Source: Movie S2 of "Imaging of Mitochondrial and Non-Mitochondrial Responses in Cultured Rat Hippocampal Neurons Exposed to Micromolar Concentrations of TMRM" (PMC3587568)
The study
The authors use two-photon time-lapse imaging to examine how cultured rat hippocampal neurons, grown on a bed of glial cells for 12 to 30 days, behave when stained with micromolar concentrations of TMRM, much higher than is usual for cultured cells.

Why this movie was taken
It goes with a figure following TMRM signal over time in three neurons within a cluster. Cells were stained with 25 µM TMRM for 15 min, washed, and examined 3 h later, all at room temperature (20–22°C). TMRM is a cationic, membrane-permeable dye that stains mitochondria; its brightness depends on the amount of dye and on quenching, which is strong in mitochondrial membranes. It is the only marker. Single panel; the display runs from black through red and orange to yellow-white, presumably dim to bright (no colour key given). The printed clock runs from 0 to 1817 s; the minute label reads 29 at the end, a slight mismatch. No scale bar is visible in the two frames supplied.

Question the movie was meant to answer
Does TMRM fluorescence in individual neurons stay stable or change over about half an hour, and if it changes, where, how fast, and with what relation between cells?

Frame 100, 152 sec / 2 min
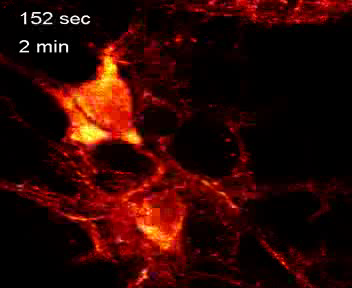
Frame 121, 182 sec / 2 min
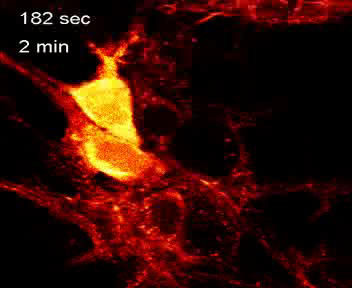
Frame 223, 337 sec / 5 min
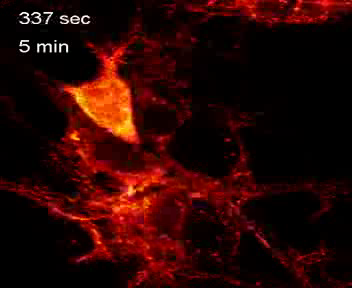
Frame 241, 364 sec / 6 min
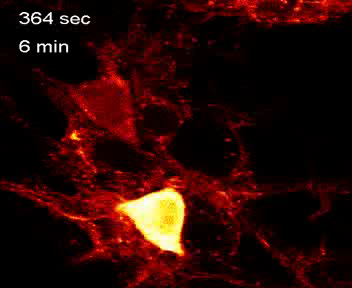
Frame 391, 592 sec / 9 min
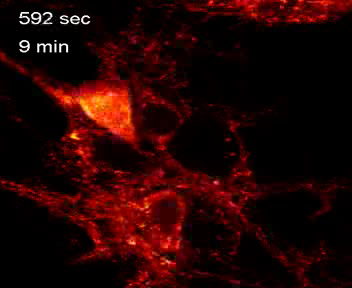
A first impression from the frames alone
The release wave in one neuron starts from different sites and reverses direction between cycles. Frames: in the first two rounds the signal moves from the outer process and flank inward (152, 182, 206 s; 623, 656, 674 s). In the third it starts around the soma and far pole and fills the process last (1091, 1103, 1143 s). In the fourth it spreads both ways from the flank (1586, 1611, 1647 s). Crossing takes tens of seconds. Inference: the mitochondrial population behaves as an excitable medium with no fixed pacemaker, and the start site may be whichever group has recovered or accumulated most stress. Established: crossing this slowly is incompatible with electrical spread along the plasma membrane.

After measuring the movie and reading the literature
Dye waves in one neuron switch direction
In one dye-overloaded neuron the slow wave of brightening started in the side process in two of four rounds, around the nucleus in one and at the junction between them in one, so its direction changed between rounds, as the original paper already reports in words.

What sets the start site, and whether a hidden site above or below the focal plane leads, could not be tested with this material. What can be seen is clear and already published.

Neurons overloaded with TMRM periodically flood with bright dye. In the third neuron of this cluster, four of four rounds could be timed. In two, brightening begins in the outer process and travels inward, reaching the far pole 67-79 s after the tip. In one, the soma region brightens first, at about 1089 s, and the process tip last, at 1120 s. In one, it begins at the flank at about 1581 s and spreads both ways. Fully refreshed video frames keep the order in all four. Rounds one to three hold at every threshold tried; the flank start of round four holds at 20-50% but not at 70%, where the inner process leads by 6 s. In round three, soma and far pole are tied.

The neighbours give a mixed answer. The second neuron starts from its top in one of five rounds and from its lower apex in three or four, depending on threshold. The first neuron shows no reversal: its lower part is last in four of four. The claim is therefore about one neuron clearly and a second weakly. Movies S1 and S3 cannot test it, because no cell there repeats with a resolvable front.

Using the Figure 6 bar, fronts move at roughly 0.3-0.7 um/s. That is far too slow for electrical spread along the membrane, as the authors say. A medium able to fire from several places fits, but calling it mitochondrial goes further than the evidence. Oscillations, and occasionally waves, occurred after 100 uM FCCP, although the authors had too few waves to judge FCCP's effect and hold that mitochondria contribute. Lifetime and ratio data point to dye moving between quenched and unquenched compartments, without matching calcium signals. The link to recovery or stress is untested.

The source paper, citing this movie, states that waves ran in random directions from unpredictable locations, sometimes cell bodies and sometimes neurites, and calls this most remarkable. Figure 6 and Figure S1 plot only whole-cell traces, so the onset times per round are the only addition. Waves that may start anywhere in a critical mitochondrial network are also described for heart cells, at about 200 um/s in the model. The observation is confirmed, but it is not new.

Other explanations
Rival 1 concerns where it starts, 2 and 3 what carries it; they are not exclusive.
1. One fixed start site outside the roughly 2 um focal plane: about 15%; needs z-stacks, which do not exist. Against: continuous in-plane spread from three places, including outward along the process in round 3.
2. Mitochondrial network wave driven by oxidants as the main carrier: about 25%. For: similar waves in heart cells. Against: FCCP result; the paper found no sign of light-induced onset.
3. Non-mitochondrial or mixed store, a chemical wave linked to early apoptosis (authors' proposal): about 60%; the store is unidentified.
4. Plain dye diffusion: unlikely; bright amplitude is kept along the path and the authors consider diffusion faster.
5. Triggering by the bright neighbour: unlikely as a rule. In round 1 the third cell's process (118 s) leads the second cell (143-152 s), in round 3 the second cell is dark. In round 4 the second cell is already bright beside the flank, so it remains possible there.
6. Video compression: excluded as the cause of the order in rounds 1-4. Display saturation does not set onsets at 20-50%.

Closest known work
PMC3587568 (source, opened): same movie and same claim; what is left is only the per-round onset times in one neuron. PMC2813265 (opened at matching passages): model and heart-cell data in which a small perturbation anywhere in a critical mitochondrial network can start a depolarisation wave. Same kind of idea; differs in cell type, about 200 um/s in the model, and a cell pair whose oscillations start from one end. PMC7519669 and PMC4151091 (abstracts only): waves and clusters in heart mitochondria.

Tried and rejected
Compression lag (refreshed frames keep the order). Threshold choice: rounds 1-3 robust, round 4 not at 70%. A consistent trigger by the second neuron (order differs). Reversal in the first neuron (0 of 4). Repeats in Movies S1 and S3 (not resolvable); the large onset spreads for two Movie S3 cells in a check come from incomplete dimming and a sudden drop, not fronts. My earlier axis correlations for the second neuron were ambiguous in 3 of 5 rounds and are replaced by a check.

